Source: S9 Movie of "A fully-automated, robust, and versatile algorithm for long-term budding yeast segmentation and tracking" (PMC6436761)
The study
The authors develop software that outlines and follows individual Saccharomyces cerevisiae cells in time-lapse images, and test it on different cell shapes, objectives and imaging methods. It segments backwards in time, using each result as the seed for the next image.

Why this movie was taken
It compares two inputs to the software on the same field of diploid cells (strain YL50) in sporulation medium (YNA, with potassium acetate), in a microfluidic chamber at 25°C. Left: outlines obtained using composite images (phase contrast combined with the GFP channel). Right: outlines obtained using phase images only. The GFP is on Vma1, a vacuolar ATPase subunit marking vacuole boundaries; it was not added for segmentation. Each coloured line is the software's boundary for one cell, drawn over a greyscale image that looks like phase contrast in both panels (not stated). 40X objective; one frame every 12 min, 100 frames, clock printed from 0.2 to 20.0 h. No scale bar.

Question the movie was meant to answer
How do the cell outlines compare between the two inputs, across cells and over time?

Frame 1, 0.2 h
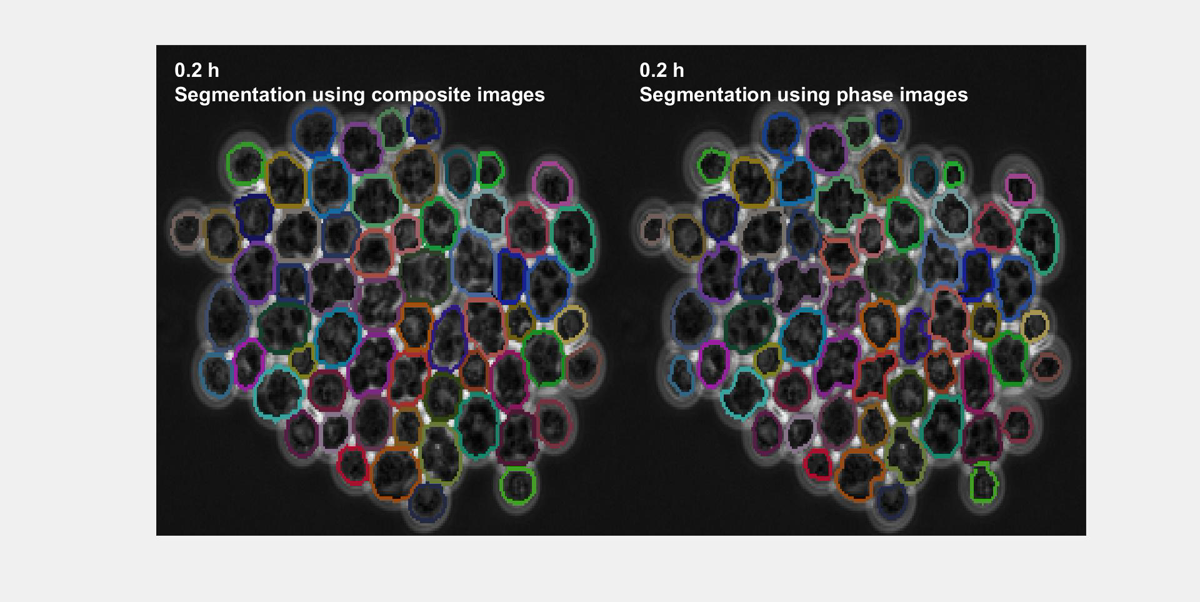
These are diploid budding yeast starved in acetate medium, the condition that pushes a/α diploids out of the mitotic cycle. In other work, such cells respire the acetate, remodel their cytoplasm partly through autophagy into the vacuole, replicate DNA once, pass through two meiotic divisions and wrap up to four nuclei as spores inside the old mother cell, now an ascus. Vma1 is part of the V-ATPase that acidifies the vacuole, so Vma1-GFP marks an organelle boundary inside the cell, not the cell wall.

At 0.2 h the cells form a crowded single layer, pressed into polygons where they touch and rounder at the colony edge. Their interiors are mottled, probably with vacuoles and granules, and I see no clear spores. The smaller cells may be recent daughters.

Both panels show the same cells, so differing outlines cannot be biological. Composite outlines are mostly smooth and near the cell edge; several phase-only outlines are jagged or cut inward, notably in small peripheral cells. Phase-only segmentation probably mistakes internal contrast for the cell margin, whereas the vacuolar signal adds contrast within the cell. Because segmentation runs backwards, this earliest frame is processed last and may carry accumulated errors. The test is whether that gap persists as the cells' interiors change.

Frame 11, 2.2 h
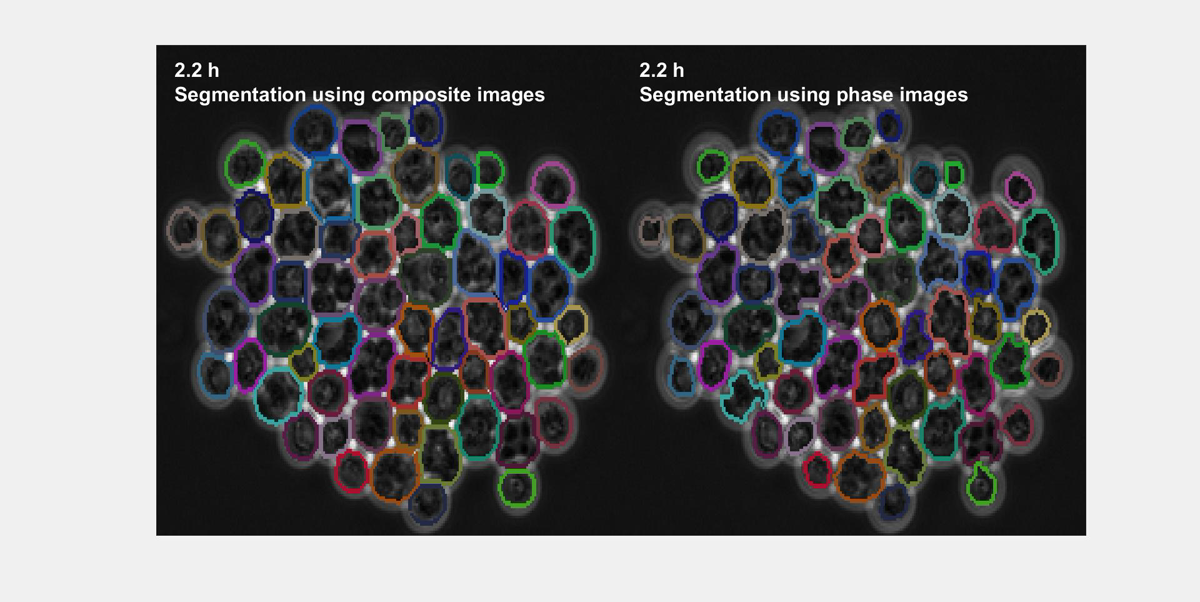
The starved cells form no new bud over these two hours, but they are already doing two different things. In the large cells the cytoplasm is partitioning: just left of centre, one mottled cell resolves by about 1.4 h into rounded dark lobes separated by bright clefts, and by 2.2 h a lower-right cell shows four dark compartments. These are probably young spores, since in phase contrast a vacuole usually looks paler than the cytoplasm. If so, these cells entered meiosis before the clock started; nothing here reports nuclei or DNA. Many small cells instead enlarge by roughly a tenth, so acetate still supports some growth without division.

The cell just below the lobed one remodels differently: a broad, smooth grey body replaces much of its mottling and shifts about within it, probably a large vacuole, but without Vma1-GFP shown separately that is a guess.

A phase-only outline at the lower left edge gains a deep notch while its composite outline stays rounded. It is worse at 2.2 h than at 0.2 h, so backward error accumulation alone cannot explain it; changing internal contrast probably contributes.

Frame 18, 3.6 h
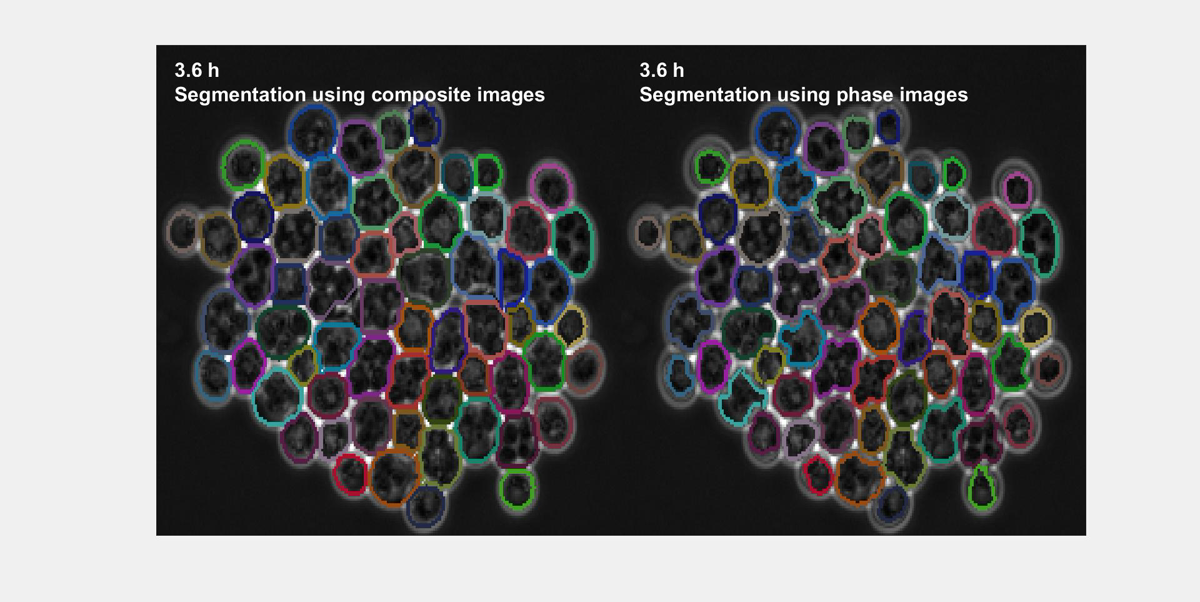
The large starved cells keep partitioning without budding. Left of centre, the lobed cell holds its rounded dark bodies with bright clefts between them, the lower-right cell keeps four dark compartments, and a cell below the centre becomes lobed by about 3.0 h. Bodies this regular and this lasting suit spores forming inside the mother cell better than shifting vacuole lobes, although spore walls and nuclei are not resolved. Several small cells go on enlarging and show one pale central body instead.

The cell below the lobed one keeps its smooth grey body until about 3.2 h, changing its shape, and is patchy by 3.6 h. A vacuole that fragmented, reshaped or left the focal plane would all fit.

The composite outlines are not immune to error. From about 3.0 h, the lobed cell acquires a straight diagonal cut across its lower corner. The cut runs along a real bright cleft between lobes, which the phase-only outline follows as an indentation, so some phase-only indentations may be true to a lobed ascus. Others are not: the lower-left cell keeps its deep notch. Adding Vma1-GFP probably steadies most boundaries, but not where cells crowd together.

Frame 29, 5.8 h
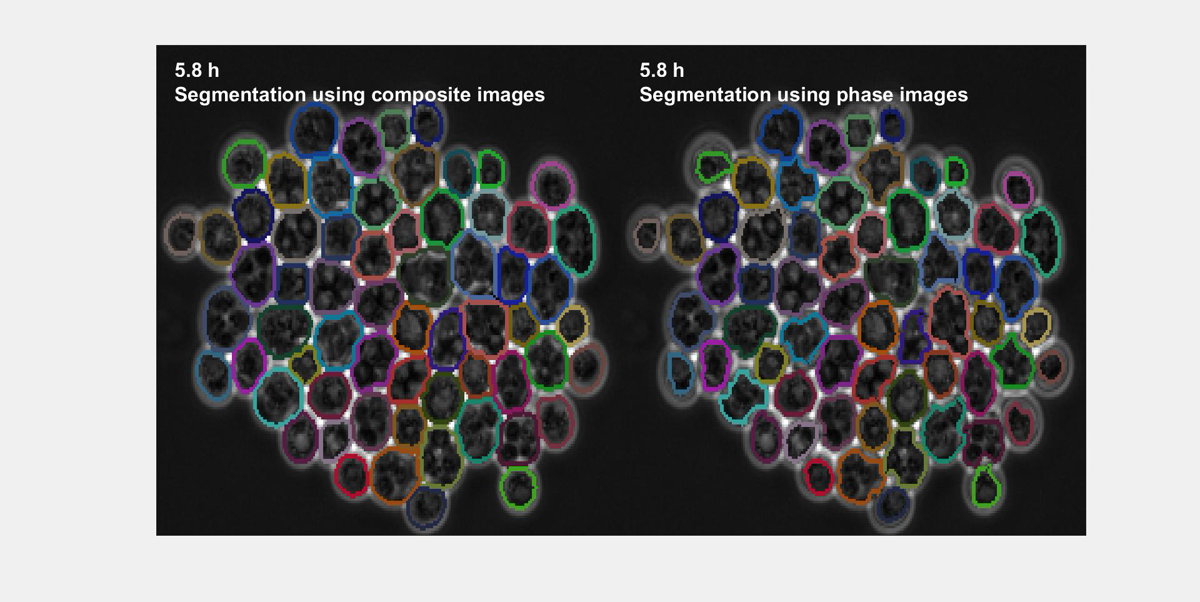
Sporulating cells begin to contract abruptly around their spores. Below the colony's upper row, one mottled cell turns between 5.2 and 5.4 h into a tighter cell with four distinct round bodies, losing about 15% of its outlined area in one frame. Its neighbours near the centre do the same at 5.6 h, and another at about 4.6 h. The lobed cell left of centre keeps its dark bodies to 5.4 h, and they turn paler by 5.8 h. In other work, the mother cell's vacuole ruptures late in sporulation, digesting leftover cytoplasm and compacting the ascus (PMC10890087). Vacuole rupture is therefore the probable cause here, but Vma1-GFP is not shown separately to prove it. Four bodies that persist through such a change are most likely spores.

The composite outline with the diagonal cut is rounded from about 4.0 h. As tracking runs backwards, that error arose near 3.6–4.0 h and was carried to about 3.0 h, then recovered, so errors need not accumulate indefinitely. Phase-only outlines remain less faithful elsewhere: a rounded cell at the upper-left edge acquires a small, flattened outline well inside its margin.

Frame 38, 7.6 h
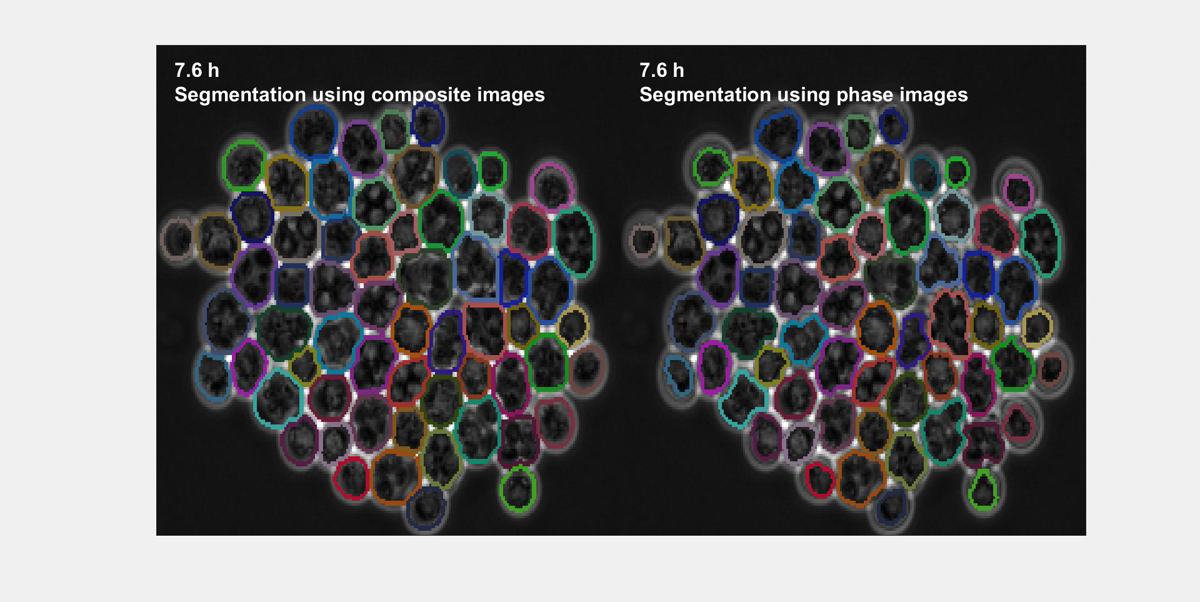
Asci formed earlier now hold steady while further cells join them one at a time. Below the colony's upper row, the contracted cell keeps four round bodies that become paler and crisper, and the lobed cell left of centre and its contracted neighbours keep theirs, which suits maturing spores. At the lower edge, another cell contracts at 7.0 h: bright specks between its lobes vanish and its outlined area drops by almost a fifth in one frame. That is probably the same vacuole rupture and ascus compaction. In other work, entry into sporulation is asynchronous, tied to cell-to-cell variation in the regulator Ime1 (PMC5100854), and this staggered timing fits. No bud appears, and small cells with one pale central body still enlarge slightly.

The phase-only outline of the upper-left edge cell switches between small, pointed and fuller shapes, although its wall and composite outline stay rounded. The lower-left notch, by contrast, persists. Phase-only errors can thus fluctuate or last, probably because internal contrast competes with the true margin, even in cells that barely change shape.

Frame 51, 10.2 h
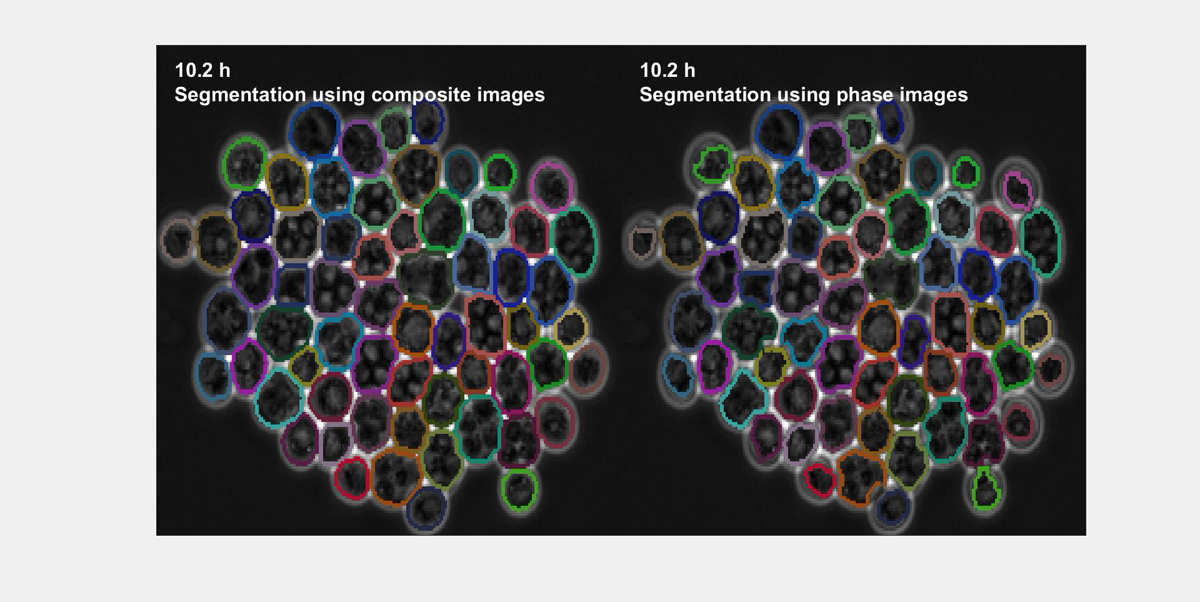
More asci compact in this interval, each on its own schedule. Two cells toward the right edge lose about a fifth and a quarter of their outlined area within single frames, at 8.8 and 10.0 h, and the bright gaps around them widen at the same moments. A central cell does so more weakly at 8.0 h. Right of centre, a crowded cell contracts at 8.6 h and a large round body stands out inside it. Vacuole rupture probably drives these steps. Below the upper row, the four-body ascus stays unchanged, and its neighbour at the upper left also shows several distinct bodies. A central cell with one broad, smooth body forms no spores and keeps growing. One small upper-right edge cell drifts slightly outward, probably loosely held.

The composite outline of the crowded cell is boxy and presses on its neighbour's until 8.4 h, then divides the pair plausibly from 8.6 h, just when that cell contracts. Phase-only outlines separate them throughout, so here the added signal did not help. At the lower edge, a phase-only outline carries a bud-like peak at 10.2 h, but the composite outline and the cell stay round, so this is not budding.

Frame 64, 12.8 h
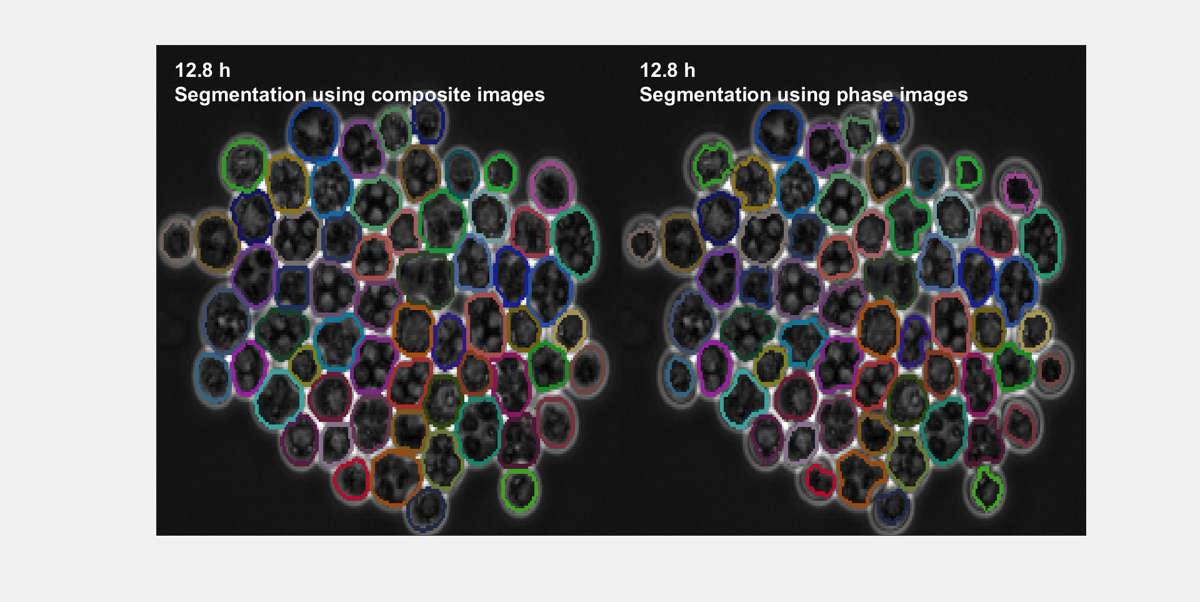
Spore packaging becomes plain in another large cell. In the upper row, a crowded, mottled cell contracts between 11.2 and 11.4 h, losing about a fifth of its outlined area, and crisp round bodies stand out inside it, leaving a widened gap beside it. A cell left of centre contracts more weakly at 11.0 h. Clusters of three or four pale bodies in the earlier asci are unchanged, so spores are now their most likely identity, though nuclei and spore walls remain unresolved. A lower-central cell behaves differently: its diffuse interior shows a ring-like body around a darker centre at 12.4 and 12.8 h. Local vacuole remodelling is plausible, but a focal shift could contribute. Small non-sporulating cells still enlarge a little.

Right of upper centre, a phase-only outline develops a deep side notch from about 12.0 h, while the composite stays fuller. A bright crescent lies along that side, so the phase-only input is following real contrast, and which outline is truer is unclear. A small upper-right edge cell becomes C-shaped only in the phase-only outline by 11.0 h. The composite also slips: as the upper-row cell contracts, its outline keeps a spur reaching into the empty gap at 11.4–11.6 h.

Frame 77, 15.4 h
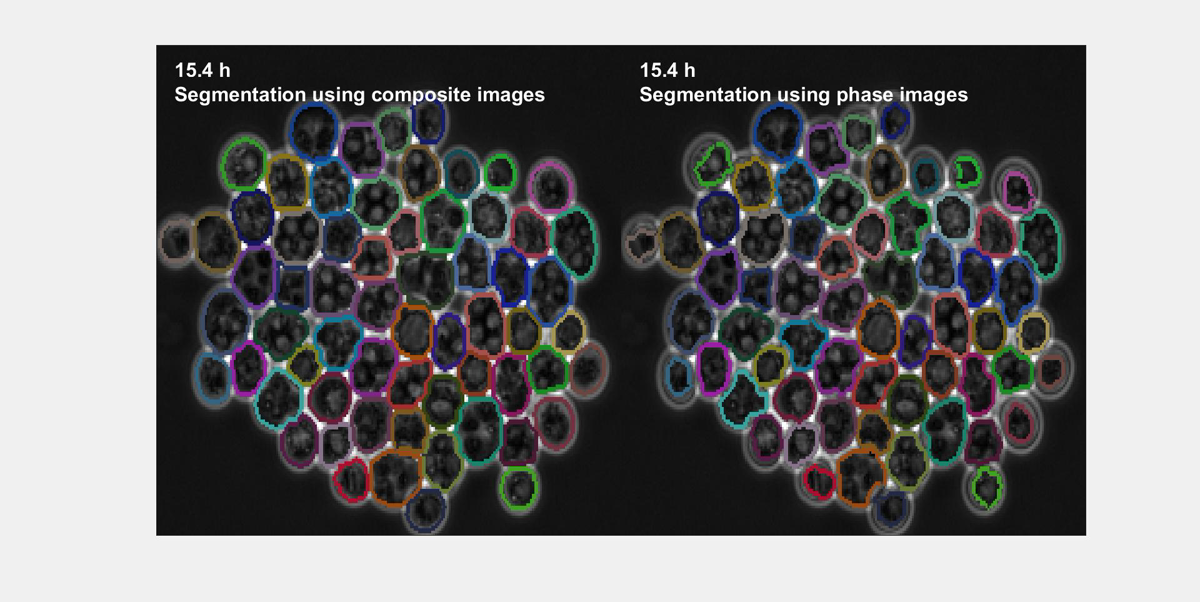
One more ascus compacts while earlier ones stay as they were. The lower-right cell, divided into compartments in earlier hours and then mottled, contracts at 14.6 h, losing about a quarter of its outlined area in one frame as the gaps around it widen. That is probably its vacuole rupturing around finished spores. The three- and four-body clusters elsewhere barely change, as mature spores should. Some small non-sporulating cells continue to enlarge slowly, so starvation has not stopped all growth.

The lower-central cell follows a different course: its ring-like body is lost by 13.2–13.6 h, becomes a wedge-shaped grey patch until about 14.6 h, then a compact rounded body by 15.0 h that remains at 15.4 h. The earlier ring was therefore transient. A vacuole folding, fragmenting or fusing could do this, as could a moving inclusion. The 15.0 h image is softer, but focus has recovered by 15.4 h, so defocus alone is unlikely.

The phase-only side notch right of upper centre persists, while the composite outline is fuller at 15.4 h around the same cell.

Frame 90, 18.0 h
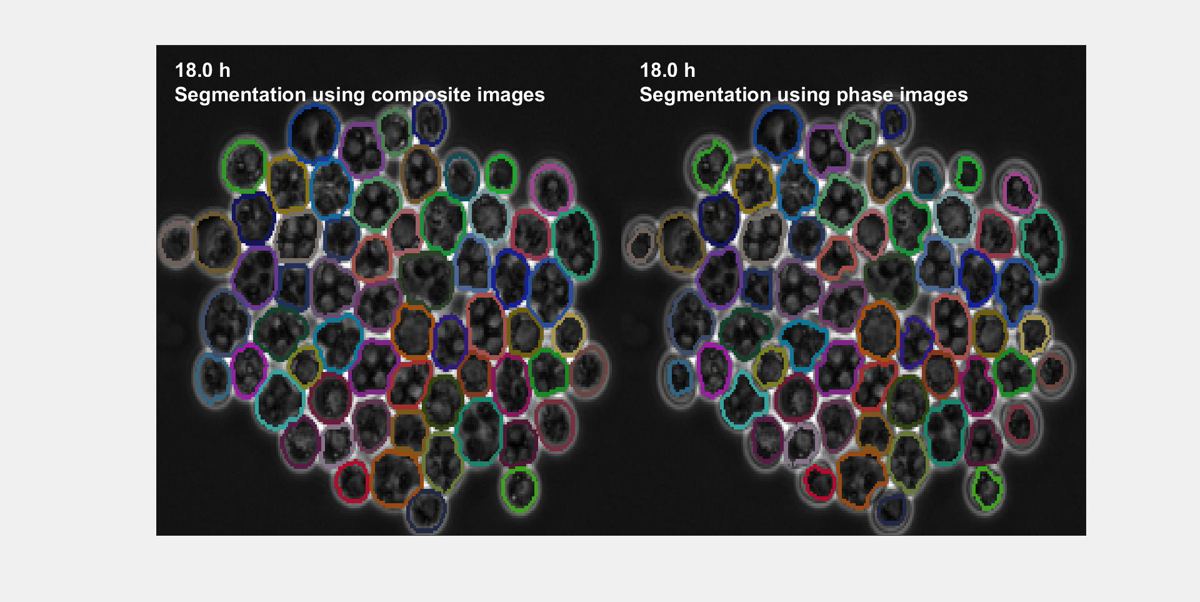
Late asci are still compacting more than ten hours after the first ones. The large upper-left cell with four bodies tightens at 17.0 h and its spores press into a compact block as the surrounding gap opens. A cell in the lower left-centre, mottled until then, contracts at 17.2 h, losing about 15% of its outlined area. The long-standing three- and four-body asci keep their contents, as expected of mature spores. Vacuole rupture probably times each contraction, so the spread reflects how unevenly cells move through sporulation.

The lower-central cell is not sporulating in any clear way: its compact body persists to about 17.4 h, fading once around 16.2 h, and gives way to a diffuse patchy interior by 18.0 h. That fits a slowly reshaping vacuole or a moving inclusion rather than a spore.

The phase-only side notch right of upper centre largely fills out by 18.0 h, and the C-shaped outline at the upper-right edge becomes rounded. Phase-only outlines still indent the small lower-edge cell, while its wall and composite outline stay round. Only ten backward steps separate this frame from the end of the series, so long error accumulation is not required.

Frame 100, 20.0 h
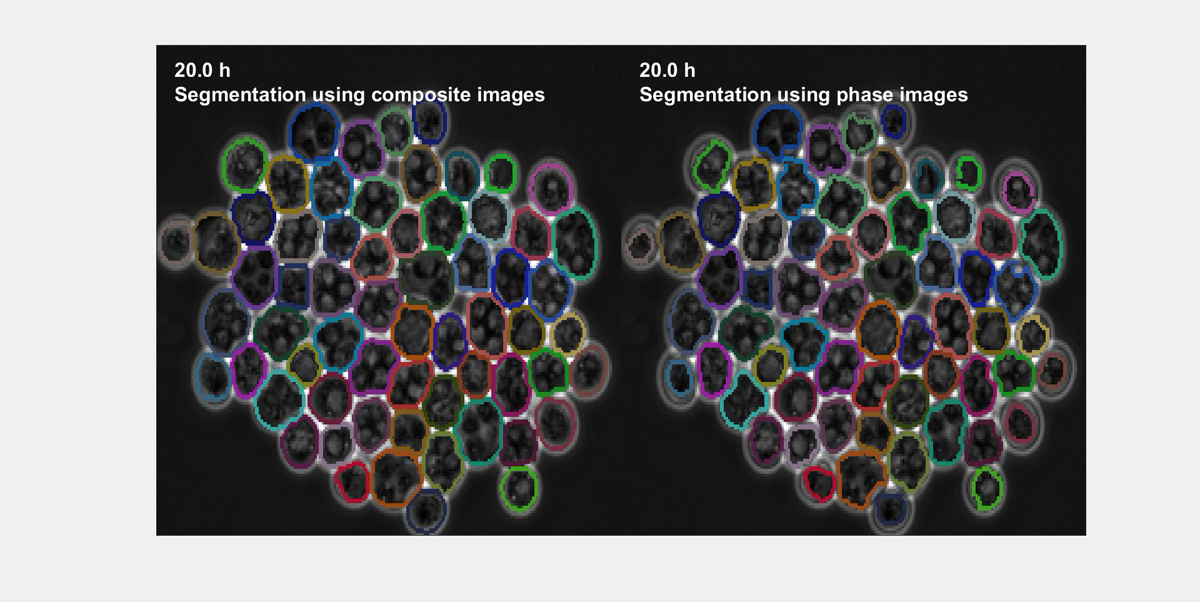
A last wave of sporulating cells matures as the series ends. At the right edge, a cell with several rounded bodies lights up with a bright spot at 19.2 h and contracts by 19.4 h, leaving separate pale bodies in a smaller outline. This resembles the compaction seen in earlier asci, so ascus maturation is more likely than death, although its bright spot is unusual. Right of upper centre, a large cell's patchy interior resolves by 19–20 h into lobes around a pale star-shaped centre, which would suit a forming tetrad. The lower-central cell again holds a rounded body around 19.0–19.6 h, then is mottled at 20.0 h, favouring a mobile or reshaping vacuole. At least twenty cells now contain three or more rounded bodies, while most small cells hold one diffuse centre, and some are still growing. No bud has formed.

Because segmentation starts at this frame, its errors cannot be inherited. Phase-only outlines already lie too far inside several small edge cells, enclosing only about half the composite area, so internal contrast or the edge halo probably misleads the phase-only input from the outset.

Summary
Diploid yeast in acetate leave the budding cycle, and over 20 h these cells divide into two fates. No new bud appears. Many larger cells sporulate: mottled cytoplasm partitions into rounded bodies, from about 1.4 h in one cell, and by 20.0 h at least twenty cells hold three or more. The sharpest event is a sudden contraction. At least a dozen cells lose about 10–25% of their outlined area, mostly within one 12-min frame, and in several of them round pale bodies become distinct or the gap around the cell widens. These steps run from about 4.6 to 19.4 h, so sporulation is asynchronous. In other work, the mother cell's vacuole ruptures after the spores form (PMC6711709), with digestion of leftovers and compaction of the ascus (PMC10890087), the probable cause here. Most small cells instead keep one diffuse centre and enlarge, by a median of about 30% and up to 70–85%. A lower-central cell passes through a ring (12.4–12.8 h), a wedge, and a compact body (15.0–17.4 h), probably vacuole remodelling. Spores are the best reading of the stable clusters, but nuclei, spore walls and vacuole rupture are not reported directly, because Vma1-GFP is not shown separately.

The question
Composite outlines are generally fuller, smoother and somewhat steadier. In 56 followed cells, phase-only outlines typically enclose about 84% of the composite area, and 50 of the 56 are smaller. The gap is largest in small edge cells, where several phase-only outlines enclose about half. Many large cells are outlined similarly, and a few small interior cells get larger phase-only outlines. Typical frame-to-frame area change is about 1.6% for composite and 2.1% for phase-only. The gap changes little with time (about 79% early, 83–84% later) and exists at 20.0 h, where backward segmentation starts, so inherited error is not its main cause. Phase-only outlines add notches and false projections, such as the lower-edge cell's recurring peak, but some indentations follow real clefts in lobed asci. The composite also fails: a diagonal cut around 3.0–3.6 h, a crowded pair poorly divided until 8.4 h, and a spur at 11.4–11.6 h. Contraction shows in both sets of outlines, usually more strongly in the composite. Without manual reference outlines, agreement with the true margin cannot be scored.

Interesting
First, each ascus contracts within about one frame, yet different cells do so up to 15 h apart. The contraction is certain, since the outline-free phase movie of the same field shows it too; vacuole rupture as its cause is likely but unproven. The Vma1-GFP channel, aligned to each contraction, should show the vacuole boundary vanish then.

Second, fate goes with size: initially small cells mostly grow and stay unsporulated. They may be daughters that must reach a size or nutrient threshold before meiosis. Confidence is moderate for the pattern and low for the cause, because size, age and edge position are confounded, and cited work found no effect of cell size on the timing of meiotic divisions (PMC5100854). Bud-scar staining with an Ime1 reporter would test this.

Third, a central cell keeps one broad, smooth body and grows by about half, while the lower-central cell repeatedly reorganises its interior. Both may be non-sporulating cells with differently behaving vacuoles. I am confident they differ, but not of why. Z-stacks of the vacuole marker and a viability dye would help.

